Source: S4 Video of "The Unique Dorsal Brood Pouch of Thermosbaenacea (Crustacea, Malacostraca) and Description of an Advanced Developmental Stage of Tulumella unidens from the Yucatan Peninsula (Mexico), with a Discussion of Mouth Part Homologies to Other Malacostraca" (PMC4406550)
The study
The authors describe brooding and external morphology in Tulumella unidens, a small cave crustacean that carries its offspring dorsally under an enlarged carapace (the brood pouch). They use one egg-carrying female from an anchialine cave, filmed alive and later examined by electron microscopy.

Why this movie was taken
It is a closer view of the live female, focused on the brood pouch and its posterior margin, near the border between thorax and pleon (hind body). She was in a Petri dish in the lab, filmed through a dissecting microscope with LED light; no stain or marker is used, so brightness is only light from the tissue. Single panel. In the last frame the pleon extends to the left and the globular brood pouch is at upper right. Recording was at 60 frames per second; playback speed, clock and scale are not given. The first frame is grey and blocky, apparently a video-compression fault.

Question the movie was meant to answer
What does the posterior margin of the brood pouch look like in the living female, and what, if anything, does it do over time?

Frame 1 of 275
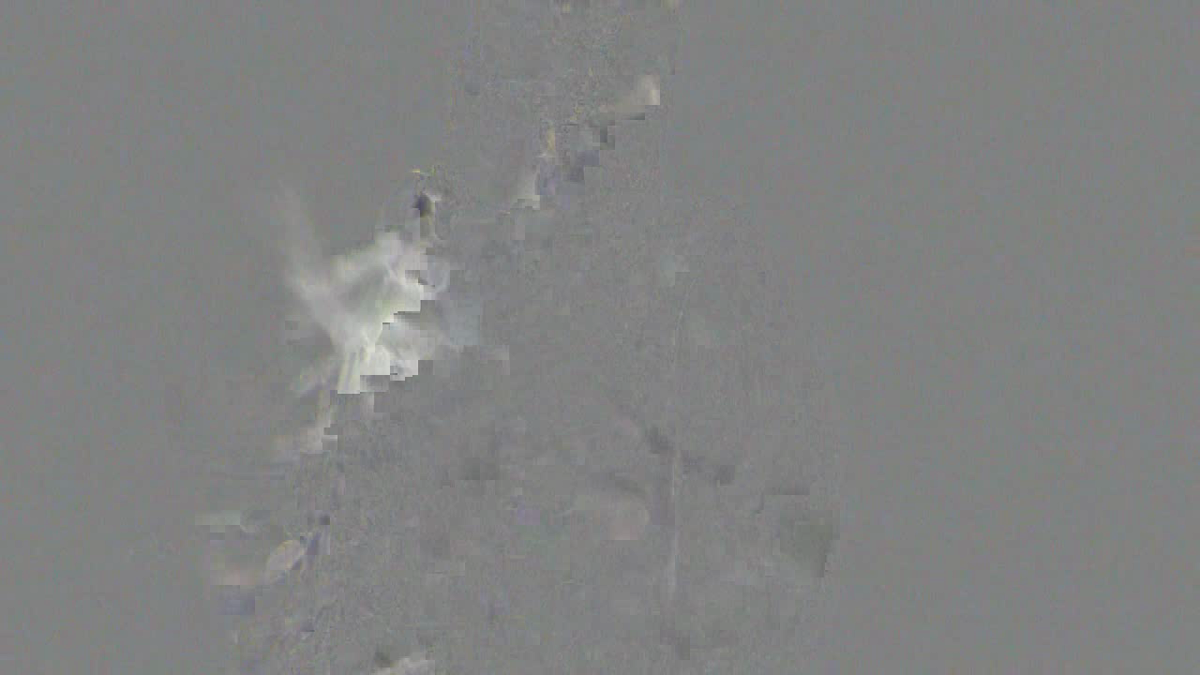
The system is a brooding thermosbaenacean female, whose carapace is enlarged into a dorsal pouch. The carapace is a fold of body wall, thin cuticle over epithelium, that arches back over the thorax. Embryos develop in the space between the fold and her back, whereas the related peracarids brood in a ventral marsupium. In thermosbaenaceans the carapace chamber is also considered respiratory, ventilated by beating maxilliped epipods, so a current there would probably bring oxygen to the brood as well as to the mother. That matters because anchialine cave water can be poor in oxygen.

The posterior margin, near the thorax–pleon border, is where the pouch could open, let water out or hold the embryos in. The movie asks whether this edge is a passive rim or moves, and whether any movement is rhythmic, as pumping or ventilation would be, or just follows the flexing body and beating limbs.

Her present state cannot be read, because compression failure has erased most of the image. The fragments run obliquely, perhaps along her body, and the pale, streaky patch may include tissue or appendages, but neither the margin nor any embryo can be identified. The frame therefore gives no baseline for the margin's position or movement.

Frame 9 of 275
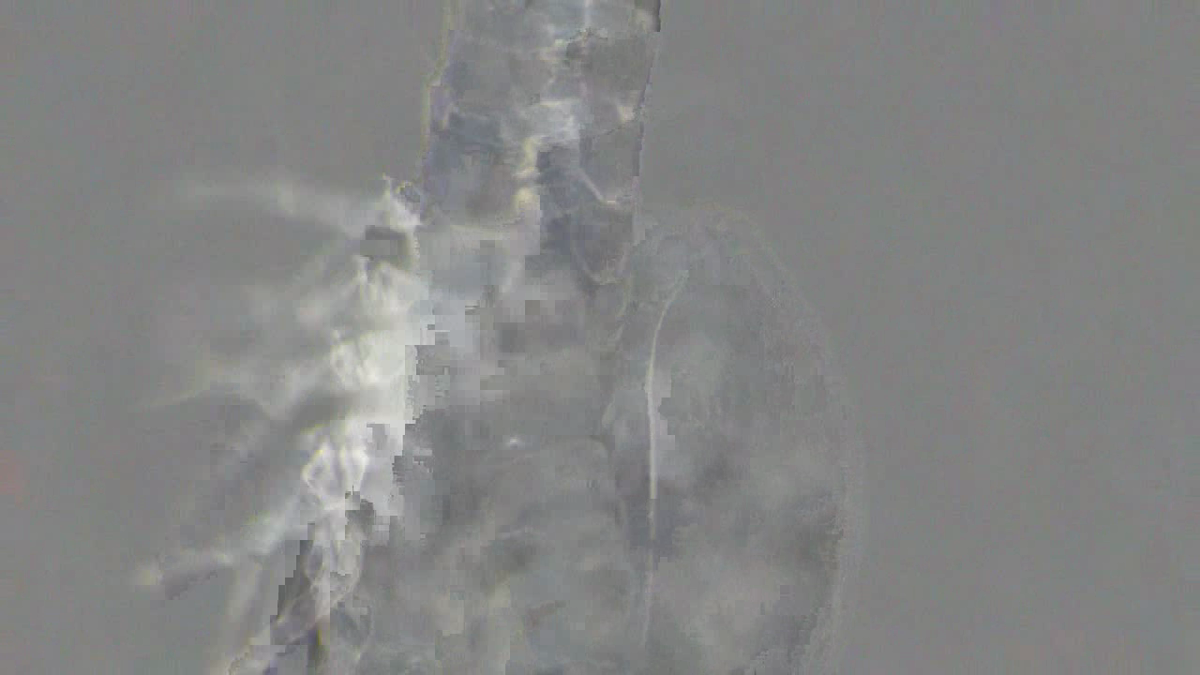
The female is beating her thoracic legs beside a pouch that bulges, domed, over her back. The image is recovering enough to show her in side view: the segmented pleon emerges from the thorax, the legs fan out ventrally, and the pouch appears as a thin, translucent dome. The pale patch in the first frame is now recognisable as the row of leg bases. Whether the pouch is shut against her back cannot be judged yet.

The hindmost visible leg sweeps back toward the pleon, then swings forward to stand nearly perpendicular to the body within a frame or so, and others change angle too. Such speed implies muscle-driven strokes rather than drift, probably attempts to walk or swim; whether they also move water past the pouch is unknown.

The cloudy patches inside the dome could be embryos, and the bright line along its inner side may be a carapace edge or fold. Both sharpen as the picture decodes, so neither can be read as pouch movement yet.

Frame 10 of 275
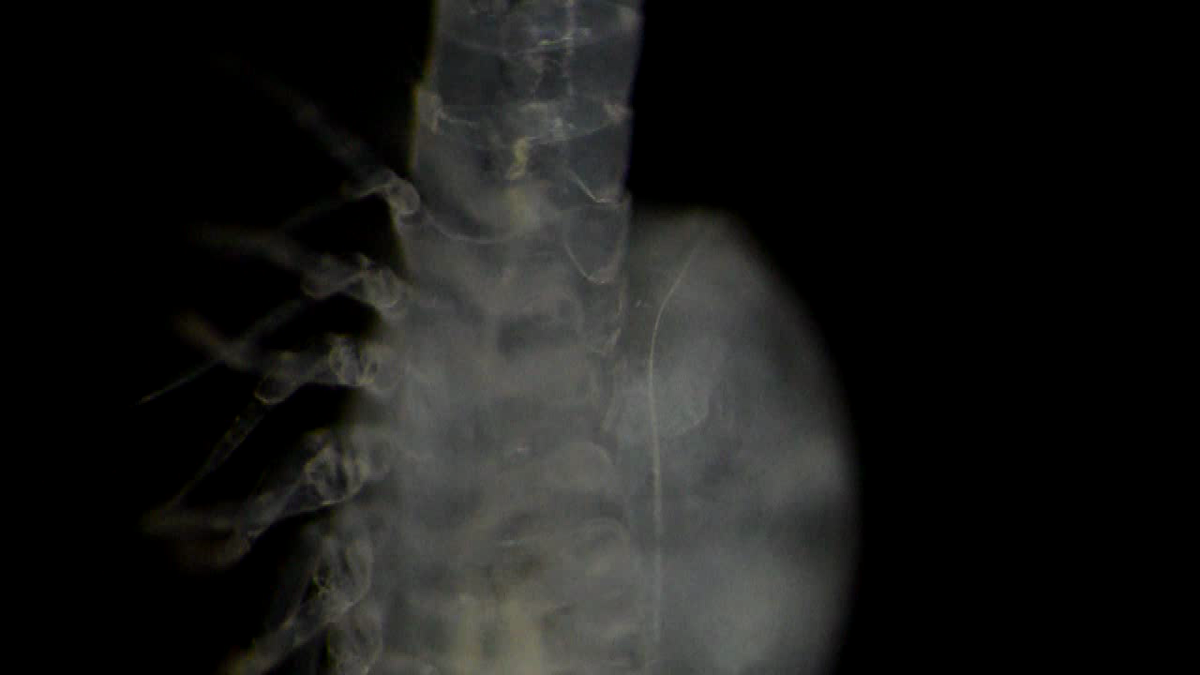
The female holds her pouch as a swollen dome behind the thorax, its rounded rear bulging clear of her back beside the first pleon segments. With the picture now decoded, the bright line becomes a thin, continuous edge that runs along the body and curves dorsally near the rear. That course fits the carapace's free margin, probably a cuticular rim seen nearly edge-on, though an internal fold is possible. A dark space separates the line from her back, but whether it is an open gap or just clear tissue cannot be told.

A pale, rounded body spans the line and shows through the translucent tissue. It is probably an embryo, but no limbs, eyes or yolk can be made out to confirm it.

The line holds almost the same course across the two frames, so no margin movement is established. The legs now stand apart as jointed, branched limbs, and the hindmost visible one is angled back toward the pleon again, so she has probably begun another backward stroke.

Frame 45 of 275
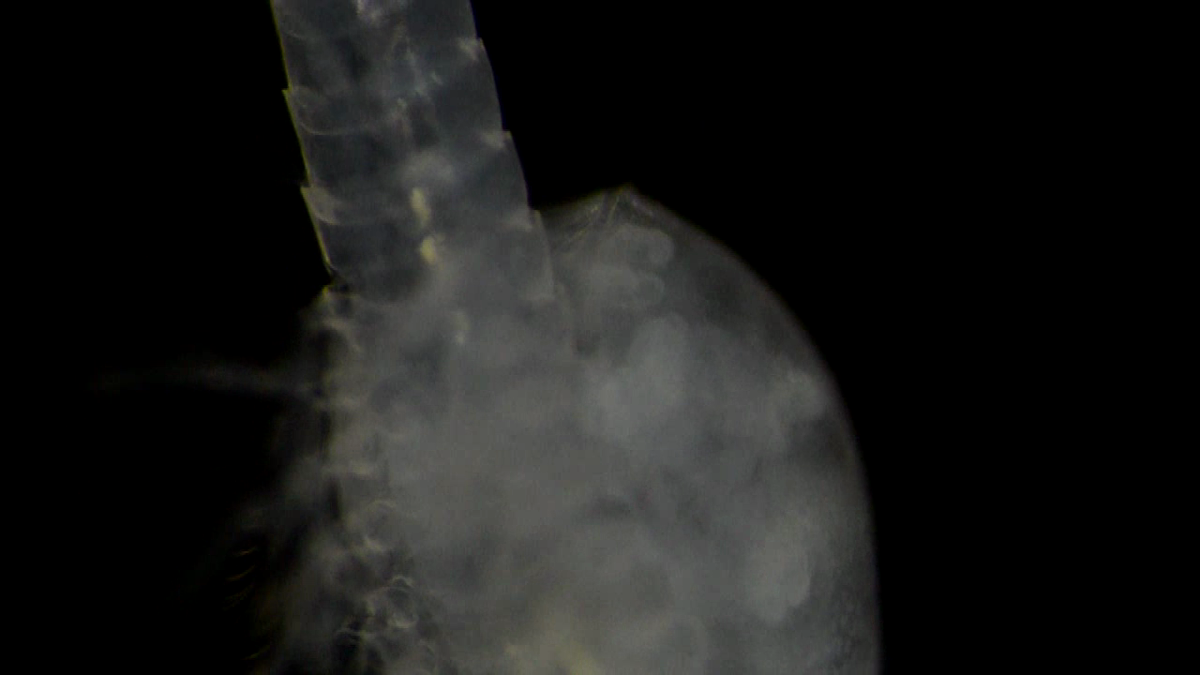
The female flexes her pleon ventrally, bending most midway through the interval and then partly straightening, probably by contracting and relaxing her trunk flexors. She seems to roll too, because the fanned leg bases become a tight row along the ventral edge. The hindmost visible leg first lies back along the pleon, then swings out and stays nearly perpendicular, so the legs are still active, but no regular beat can be read.

The pouch keeps its domed outline. The margin line slides toward her back, then fades as the plane of focus shifts to the pouch contents, and fine lines now converge on a peaked rear tip. These are probably edges or folds of the carapace meeting there. The roll and refocusing could explain this new shape without the margin moving by itself.

Just inside the tip, two rounded, finger-like lobes come into view beside larger pale bodies. They may be parts of embryos lying close to the rear margin, but neither their identity nor any movement of their own is established.

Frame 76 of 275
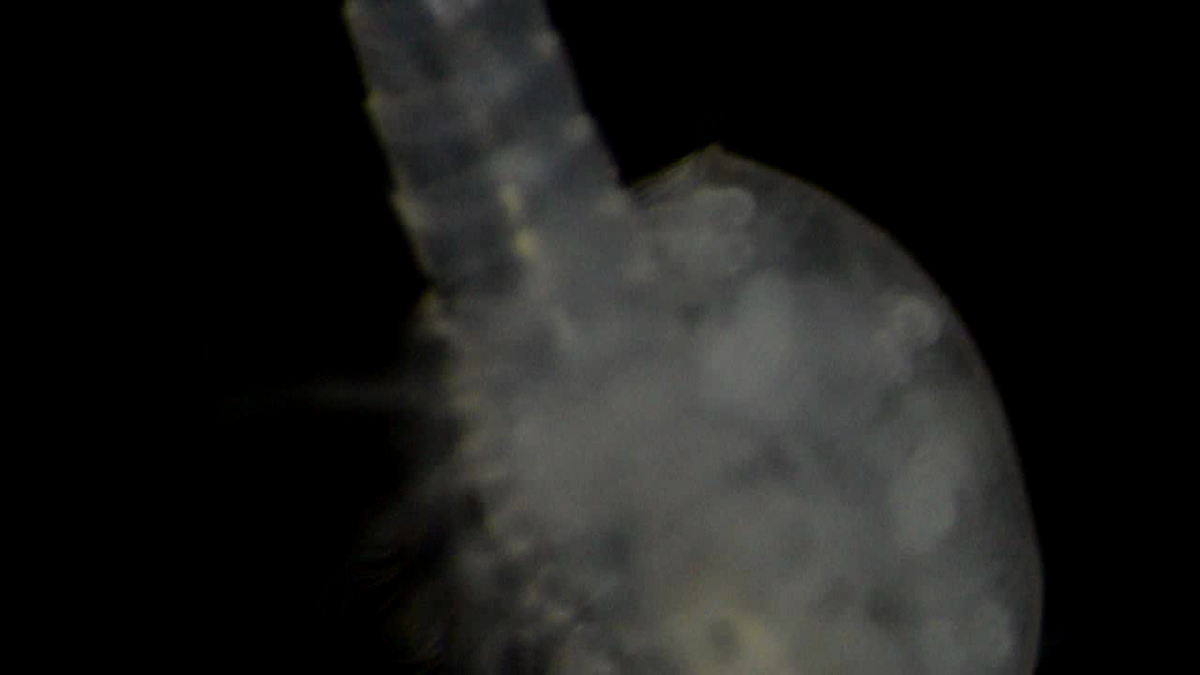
The female keeps her pouch rounded and her brood in place while her body shifts and tilts, with the most obvious movement in the first half of the interval. Pleon, pouch and contents travel largely together, so this is whole-body movement, probably with a slight roll: the pleon looks narrower and the dome bulges farther from it. Nothing here requires the pouch to inflate or contract.

The peaked rear tip persists through the shift, which makes it more likely to be a real feature of the margin than a passing fold, but it shows no opening or rhythmic movement. The two lobes stay just inside it and blur together as focus changes.

A small cluster of rounded lobes sharpens beneath the dorsal wall, probably part of another embryo, and holds its place among its neighbours. A bright, curved strand appears beside the largest central pale body and runs forward along her back. It comes up abruptly as the image sharpens, holds its place beside that body and then fades within several frames, so it is probably a fixed edge or fold crossing the plane of focus rather than a beating appendage. The outstretched leg stays nearly perpendicular, with no clear stroke.

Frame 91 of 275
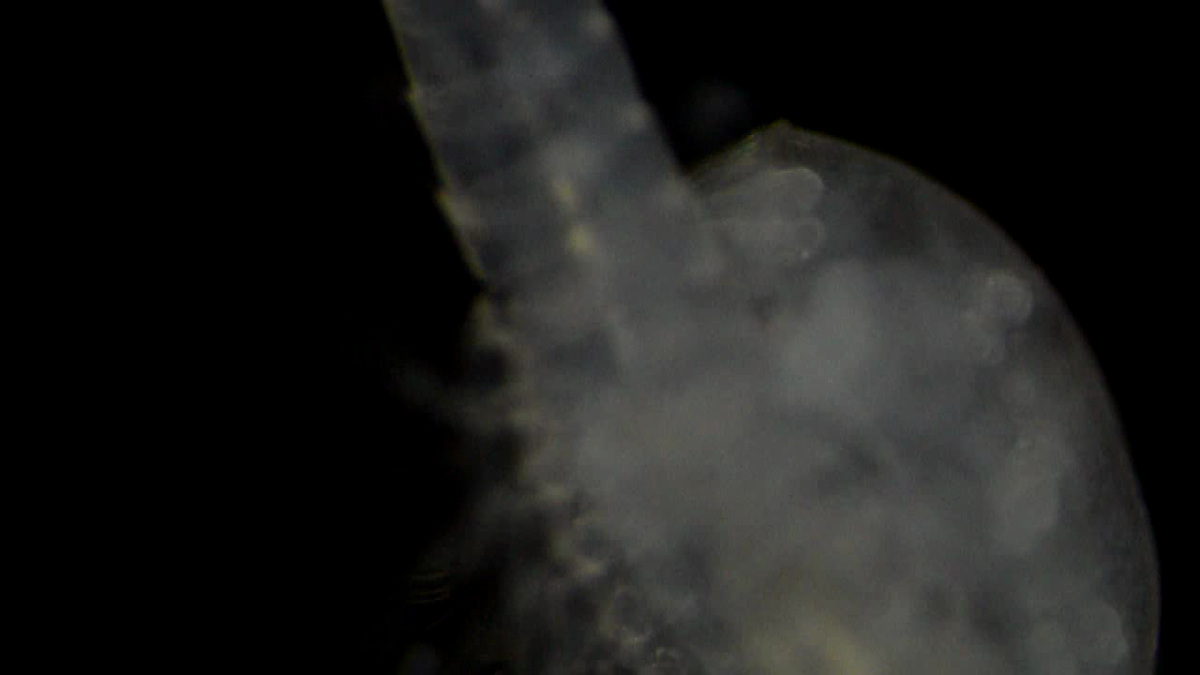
The female moves her legs again while the pouch stays shut-looking around a passive-looking brood. The outstretched leg hooks back toward the pleon in mid-interval, swings out and forward within the next few frames and drops from view, then a limb curves back from about the same place. That is probably one backward power stroke, its recovery and the start of another, though one limb leaving focus as another enters would look similar.

Her body shifts mainly early and late in the interval. By the end the pleon looks broader and the dome extends somewhat farther from it, and the contents spread slightly with it. A roll explains both better than inflation of the pouch alone.

The peaked tip and the two lobes beneath it keep their relative positions, so the margin still shows no independent movement. Sharper focus gives each lobe a smooth, rounded outline, which fits embryonic limbs or body ends, but neither flexes. A blurred speck lingers outside the tip; nothing shows that it left the pouch, so it is no evidence of an outflow.

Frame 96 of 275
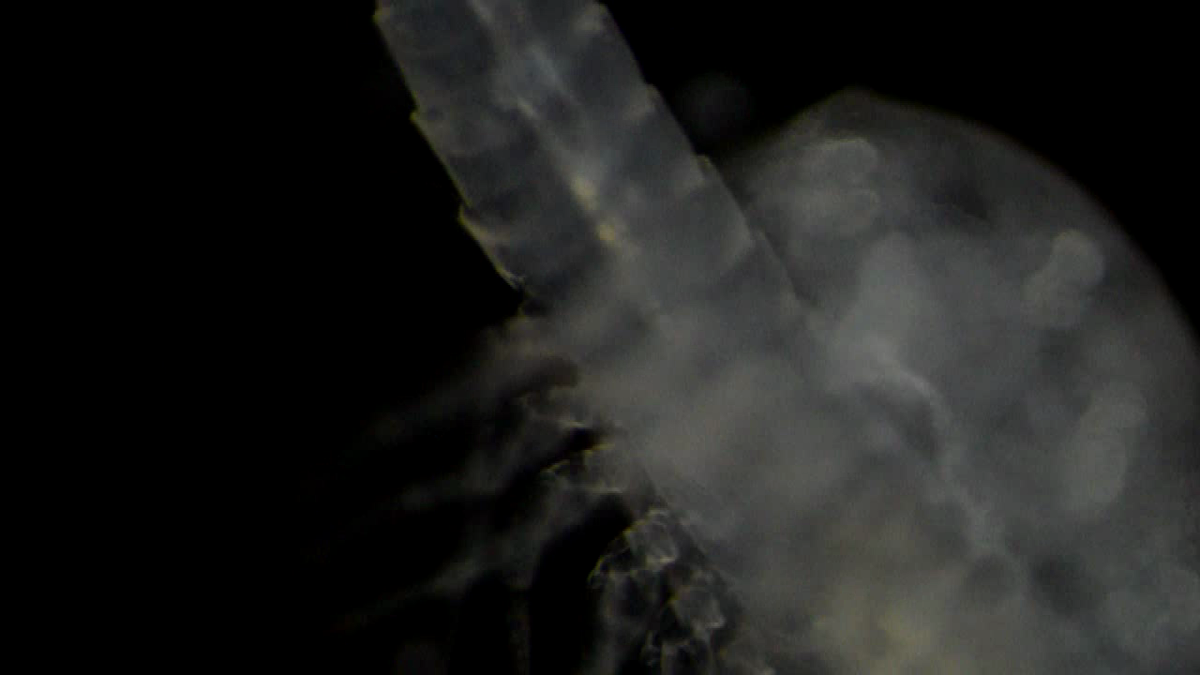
The female swings a leg forward and then shifts her whole body, carrying the closed-looking pouch and brood with her. A limb that first hooks back toward the pleon straightens out perpendicular and then angles forward, as in a recovery stroke.

The larger body movement follows, fastest after the leg has moved forward. Her pleon tilts and more legs fan into view. The blurred speck outside the pouch keeps its place while pouch and pleon move past it, so it is neither attached to her nor expelled by her; dirt in the dish or optics would behave this way.

The dome, the lobes near its rear tip and the cluster beneath the dorsal wall travel in nearly the same direction, so no separate opening or pumping is evident. As focus leaves the outer wall, the tip softens, and a wavy strand emerges along her back beside the largest pale body, where a curved strand was glimpsed before frame 76. It is therefore probably the same carapace edge or internal fold coming back into focus rather than something newly formed. The pale cord within the pleon is probably her gut.

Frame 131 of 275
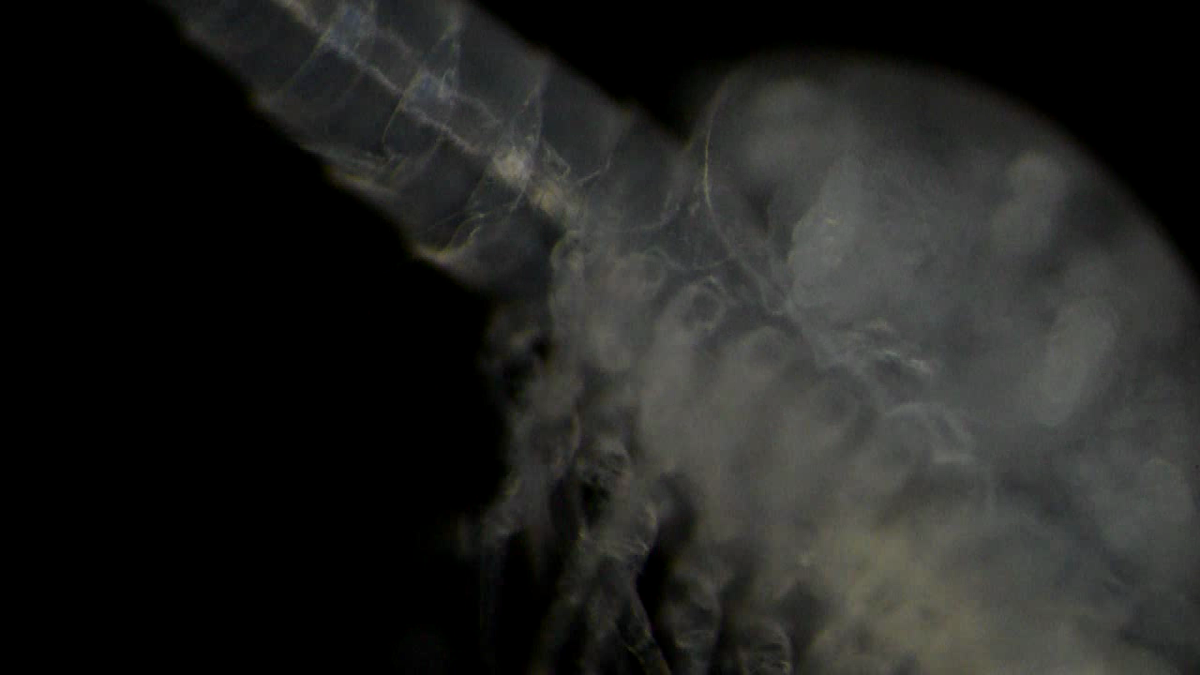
The female swings her pleon ventrally by about 25°, opening its angle with the pouch. Most of this comes in the first half of the interval; the swing then slows and reverses by a few degrees. Her thorax turns the same way but only about half as far, and the pouch less still, so she is probably bending near the thorax–pleon joint with her trunk flexors as well as turning her whole body.

The hindmost visible leg first sweeps back along the pleon, then swings ventrally and forward, and flicks back and forward once more past mid-interval. These are probably two power strokes with their recoveries.

The turn and a change of focus reveal a thin, continuous arc from her back to the rear of the dome, probably the carapace's free posterior margin. It looks more bowed late on, but no repeated opening and closing is seen, and roll could produce that curve. The rear now looks rounded, so its peaked outline depends at least partly on viewing angle.

The wavy strand along her back resolves into several fine, curled edges, either carapace folds or appendages. The larger pale bodies stay in the pouch, with no clear movement of their own.

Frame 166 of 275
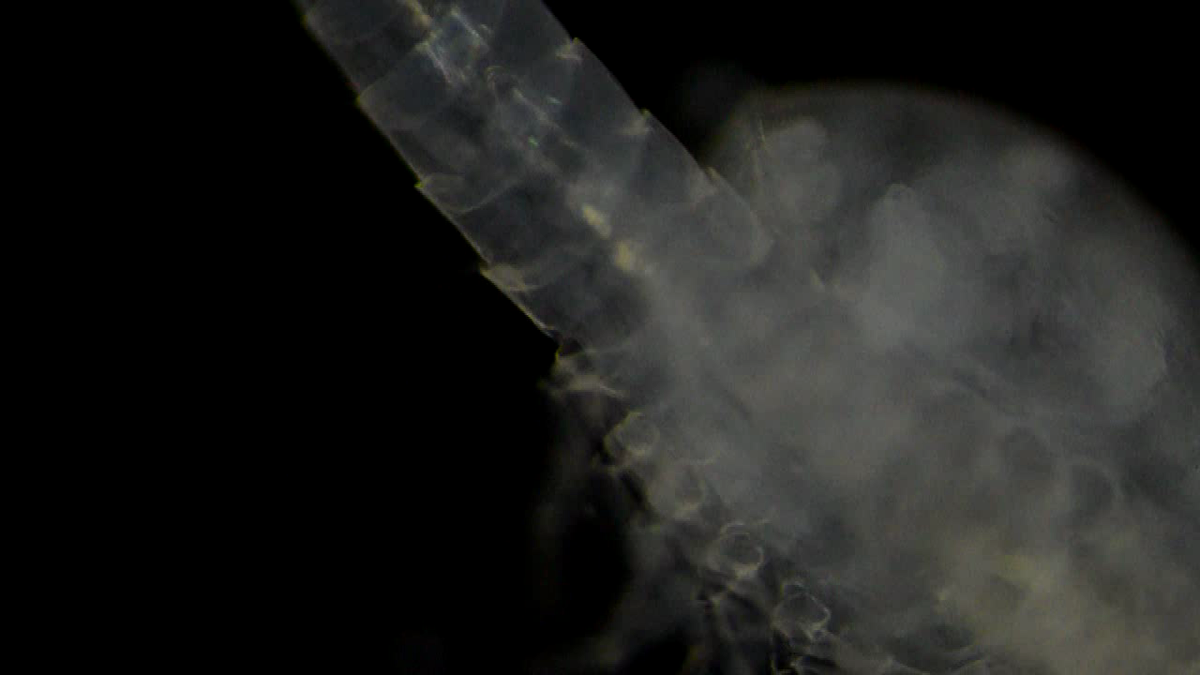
The female swings her pleon back dorsally by about 10°, undoing part of the last ventral swing, fastest early and then slowly. The pouch and its brood appear to turn about as far in the opposite sense, while the thorax hardly changes direction. The dorsal angle between pleon and pouch therefore narrows until the first pleon segment overlaps the pouch's rear edge. Trunk extensors pulling at the thorax–pleon joint would do this, but she also rolls, which exaggerates or mimics some of it: overlapping segment edges now stand out along both sides of the pleon, and the leg bases become a row of rings as the limbs turn end-on.

Her hindmost visible leg makes four quick flicks back toward the pleon, each followed by a forward return within a few frames. Two come early and two late, separated by a long hold with the leg angled forward, so the strokes are active but unevenly spaced. The pouch shows no beat that matches them.

The pouch margin keeps its arc for as long as it can be followed, then fades as focus shifts and the pleon overlaps it. That is loss of view, not evidence of closure. The terminal lobes and larger pale bodies, probably embryos, travel with the dome without clear movement of their own.

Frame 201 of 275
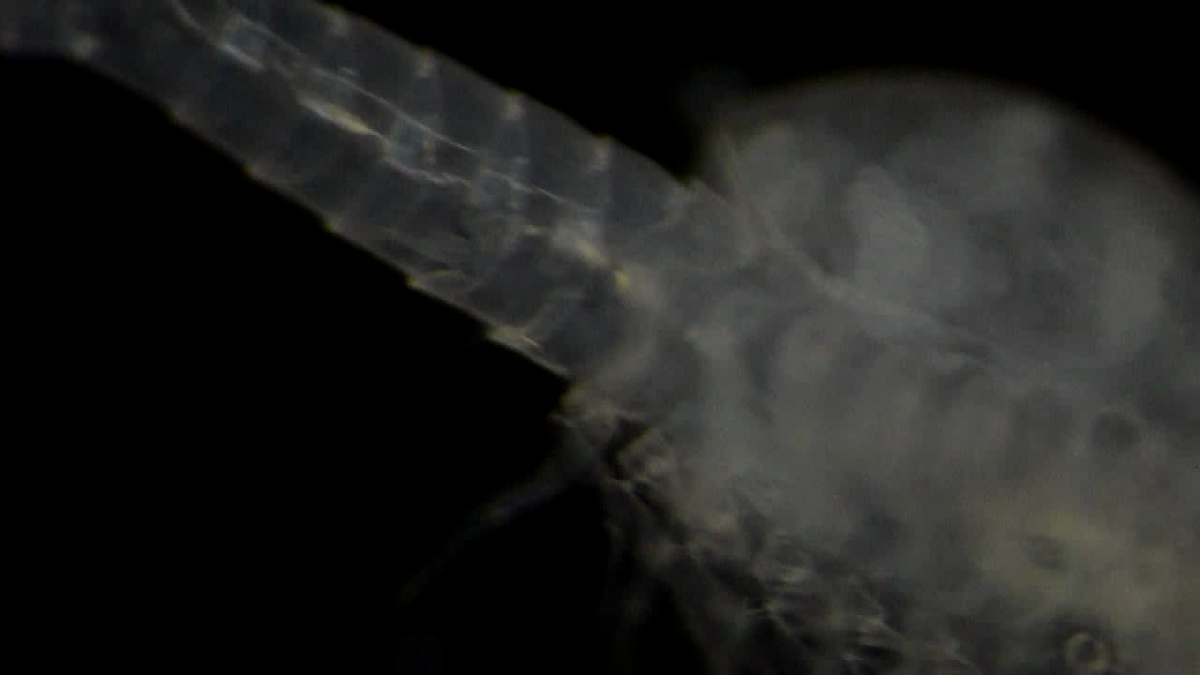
The female stays almost still at first, then makes a quick movement late in the interval: her legs sweep back, her pleon swings ventrally, and her hindmost visible leg returns. That leg trails toward the pleon as the swing begins, then stands out roughly perpendicular, which fits a power stroke and recovery. Thorax, pouch and brood turn the same way but less than the pleon, so besides whole-body rotation she probably contracts her trunk flexors, adding a modest bend near the thorax–pleon joint.

As she turns, the first pleon segment uncovers the pouch's rear, and the margin returns as a continuous line running forward along her back. Its return supports loss of view, rather than closure, at frame 166. The dome stays swollen and the pale bodies keep their arrangement, so strong trunk movement does not visibly squeeze the pouch or open it. Below the margin, a series of rounded blocks appears, probably the thoracic segments or their muscles rather than embryos.

